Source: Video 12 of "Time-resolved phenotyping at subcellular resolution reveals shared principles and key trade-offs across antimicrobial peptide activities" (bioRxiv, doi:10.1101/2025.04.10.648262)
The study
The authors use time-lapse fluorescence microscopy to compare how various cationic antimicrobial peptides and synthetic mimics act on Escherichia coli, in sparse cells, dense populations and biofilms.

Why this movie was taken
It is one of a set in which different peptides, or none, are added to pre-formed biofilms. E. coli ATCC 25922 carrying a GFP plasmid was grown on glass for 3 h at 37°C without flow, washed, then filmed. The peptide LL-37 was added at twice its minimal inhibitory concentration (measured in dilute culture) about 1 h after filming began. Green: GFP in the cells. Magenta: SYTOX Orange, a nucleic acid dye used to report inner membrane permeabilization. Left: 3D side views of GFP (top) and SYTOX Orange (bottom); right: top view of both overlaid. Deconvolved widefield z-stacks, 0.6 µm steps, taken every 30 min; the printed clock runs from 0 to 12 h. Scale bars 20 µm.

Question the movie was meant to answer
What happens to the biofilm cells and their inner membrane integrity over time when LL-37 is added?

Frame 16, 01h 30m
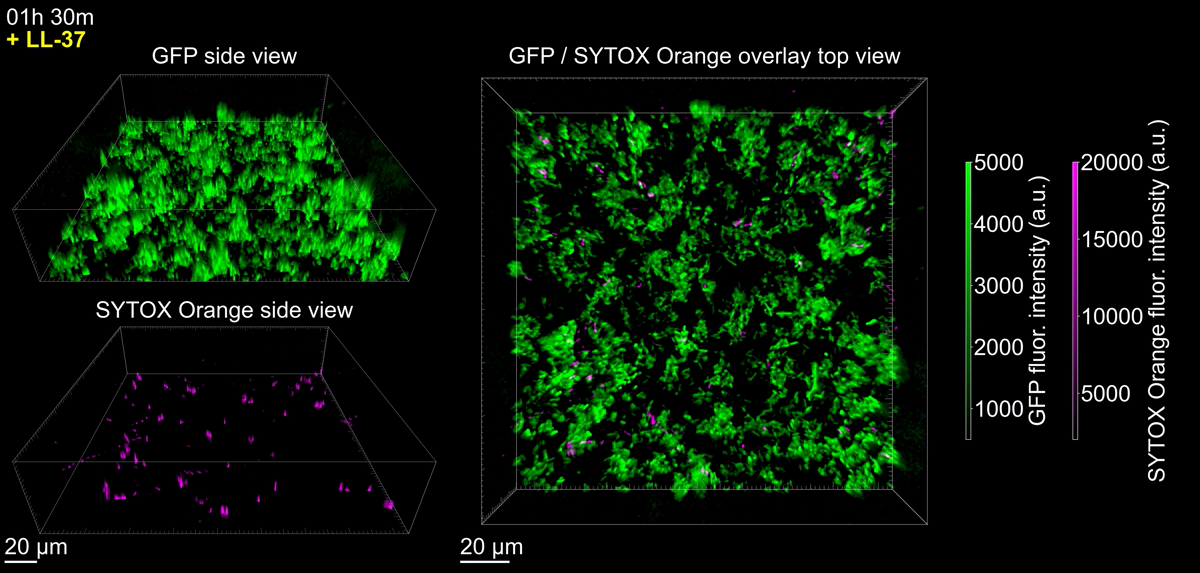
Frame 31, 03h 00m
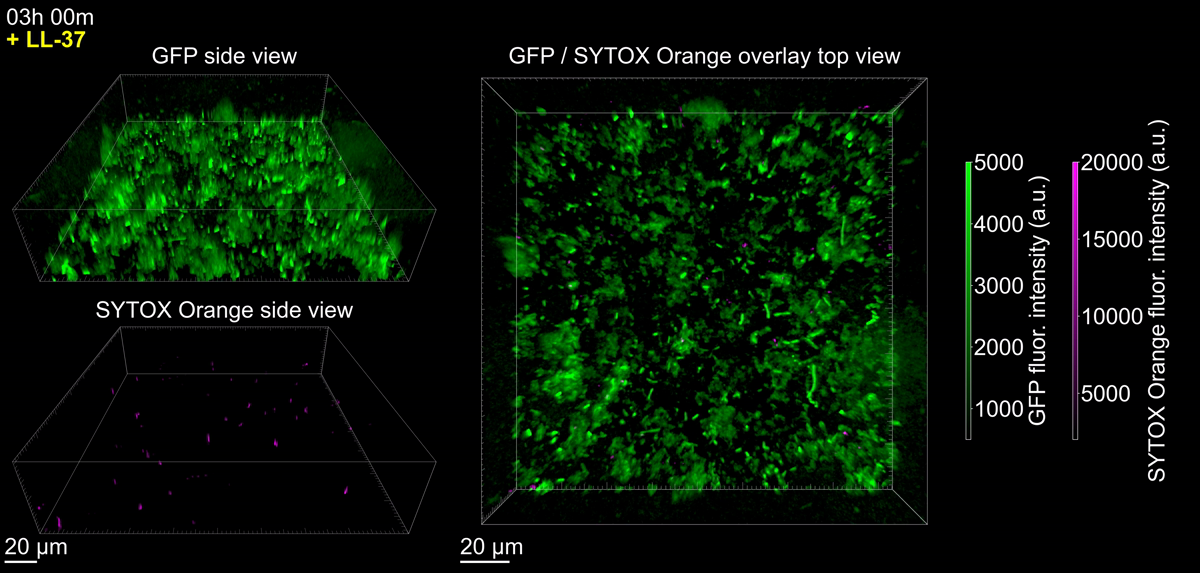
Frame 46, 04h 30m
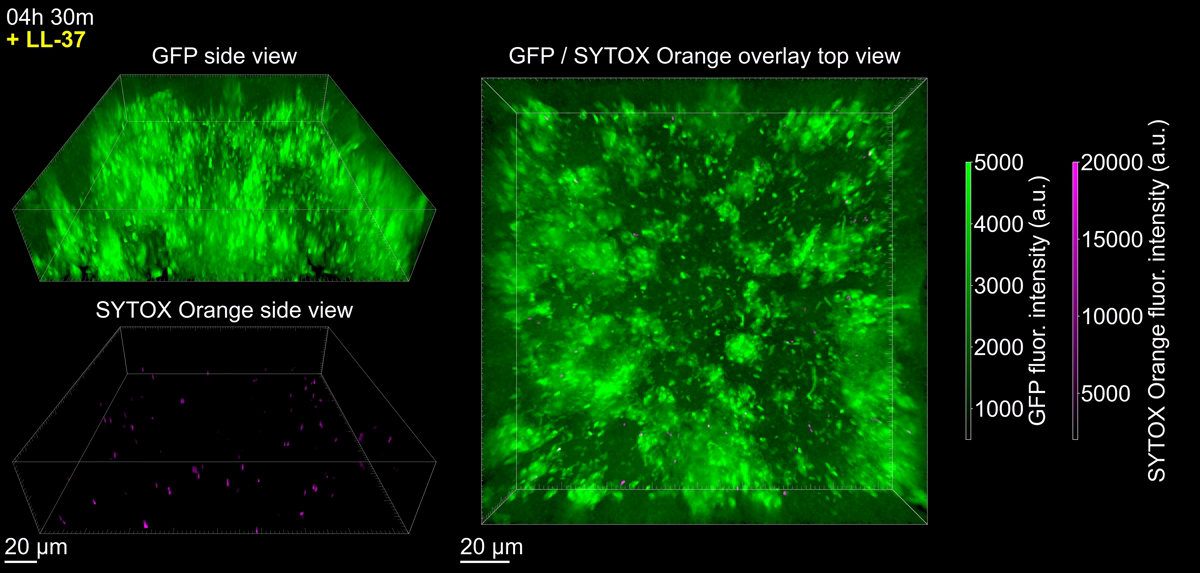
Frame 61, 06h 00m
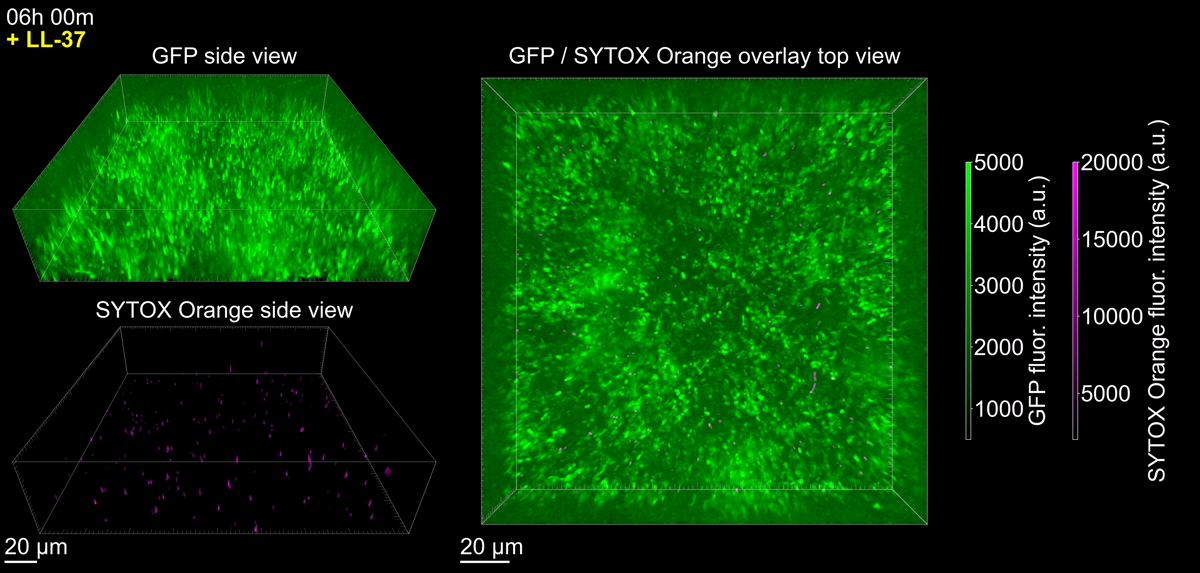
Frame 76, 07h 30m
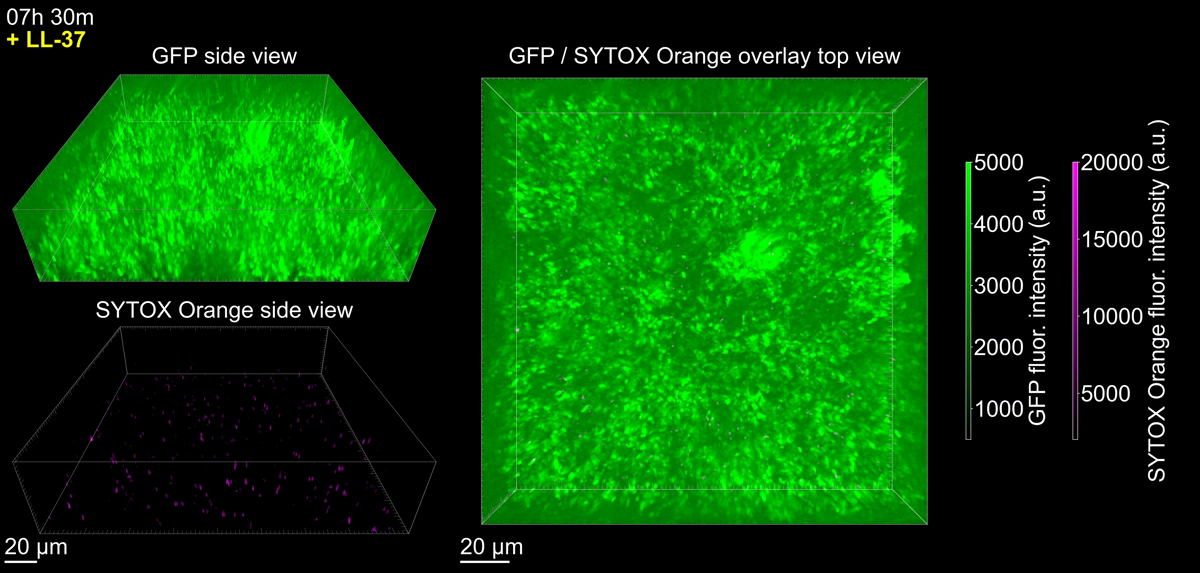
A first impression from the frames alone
Twice the dilute-culture MIC permeabilizes only a minority, and the biofilm regrows to fill the volume. Seen: about 95 stained cells or clumps at the peak of the first wave among many more unstained rods, then GFP filling nearly the whole volume by 10 h 30 min. Established: LL-37 at MIC permeabilizes nearly all sparse E. coli quickly, and cells absorb large amounts of peptide. Inference: damaged cells and debris act as a sink that protects neighbours. Curli binding, tolerance, degradation and slow penetration are not excluded. Tur1A-treated biofilm in the same set does not expand, so the outcome depends on the peptide.

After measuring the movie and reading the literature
Biofilm bacteria outgrow a human defence peptide
A dose of the human peptide LL-37 that stops thinly spread E. coli visibly permeabilized only a few per cent of the cells in one filmed field of young biofilm and delayed overgrowth by about half an hour to two hours, which the source paper already reports and attributes to the first-hit cells soaking up the peptide.

LL-37 is a human defence peptide that punctures E. coli. Here it met a young biofilm at 2 uM, twice the dose that stops dilute cultures. Cause cannot be tested in the movie: I found no measurement of free peptide in the biofilm wells, and no second dose, curli mutant or re-challenge of survivors.

What is seen is sound for one field. No membrane-damage dye is displayed before addition. At 1 h 30 there are 95 stained objects in the side view, and 2.6% of displayed cell pixels are stained in the top view; against at least 914 green maxima that is at most about 10%. Green is saturated by 10 h 30.

Controls narrow the wording. Untreated biofilm dims at 2 h and overgrows too, so LL-37 costs about 0.6-1.9 h rather than causing collapse and recovery. Dispersed cells, not biofilm alone, fill the volume. CecA and Indo stain about 60% of cell pixels by 4 h, delay longer and still overgrow (2 of 2); Tur1A and PR-39 do not overgrow (2 of 2). Failure therefore does not depend on a permeabilized minority; that is LL-37's feature, in one movie.

The display misleads at the end: gamma is 2, and total dye in the paper's plot rises while the film goes black. A second, dimmer set of stained objects appears at 6-8.5 h, absent from the control; new damage and redistributed old cells are not separated.

Is a sink of damaged cells the reason? The best evidence is the paper's trenches, where LL-37 gathers in front cells and spares those below, yet fills empty trenches. Retention of LL-37 by arrested E. coli, sparing others, was published in 2018. Two of my checks do not help the simple version. Stained cells sit in sparse places with CecA and Indo, but with LL-37 only at one of five timepoints, and Tur1A shows the bias as well. And on a rough estimate, with an assumed floor area and undercounted cells, the few stained cells would each need 2e8-2e9 peptides to halve the dose, against 3.8e7 (fitted) to 7.6e8 (colorimetric) published. Intact cells, debris or curli, which binds LL-37, may share the load; trenches show that biofilm matrix is not required.

The paper states and plots the finding, the sponge explanation and the Tur1A contrast (text; Figs. 5, 6, S8, S9). Nothing new is claimed. Useful next tests are free LL-37 against stained fraction, and following single cells through the second dye wave.

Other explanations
1. Binding by intact envelopes, debris or curli/matrix as a substantial sink (35%). For: stoichiometry above; LL-37 binds curli, and curliated E. coli are less sensitive (PMC2908543); authors stain amyloid/matrix in this strain. Against: trenches without biofilm show the same failure, so matrix is not required. Curli-null untested.
2. Display hides permeabilized cells (60% that the true share is higher than shown; 15% that it is a majority). For: gamma 2, display floor, 30 min sampling, loss of lysed or detached cells. Against: the same rendering shows 60-63% in CecA and Indo; Fig. S9D totals keep LL-37 lowest of class I at 1-4 h.
3. Transport barrier without uptake (10%). Against: empty trenches fill within about 60 min; this biofilm is thin. Not measured in the biofilm.
4. Proteolysis of LL-37 (10%). Known for some bacteria; untested here. Against: eLife 2018 reports the peptide stable over its experiments in a different strain.
5. Tolerant or resistant subpopulation (10%). Re-challenge untested; the short delay suggests most cells were never arrested.
6. Poor mixing or inactive peptide (5%). Against: replicate points in Figs. 6C and S9D.

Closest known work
Nearest: PMC6298785 (Snoussi 2018, opened, passages read). Same peptide and species; absorbing non-growing cells spare growing ones, MIC rises with density, regrowth is delayed. Differs: dilute cultures and microcolonies, not biofilm. The source paper itself supplies the biofilm case, so nothing of the central claim is left as new.
PMC12467774 (2025 review, opened): sequestration by dead cells and biofilm matrix.
PMC2908543 (2010, opened): curli bind LL-37; rival sink.
PMC10285323 (opened): same strain ATCC 25922; LL-37 inoculum effect much less than for HBD1, which weakens any assumption that it must be large here (medium differs).
PMC7831100, PMC8757749 (not opened; abstract openings only): inoculum effect for cationic peptides, modelled trapping.

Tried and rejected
Splicing: none seen; each timepoint holds about 5 frames. GFP bleed-through as source of late magenta: rejected, the control is as green with 0-8 objects. GFP dip as killing: rejected, present in control. Stained share as predictor of survival: rejected; LL-37 has least staining and shortest delay of class I, CecA and Indo stain most and still overgrow, PR-39 stains 1.1% at 2 h and does not overgrow. Stained LL-37 cells lying in sparse places: not shown. My first area figure (5.8% with 3% drawn-frame floor) is replaced by 2.6% with the frame removed. Doubling times: not attempted, because of gamma and saturation.

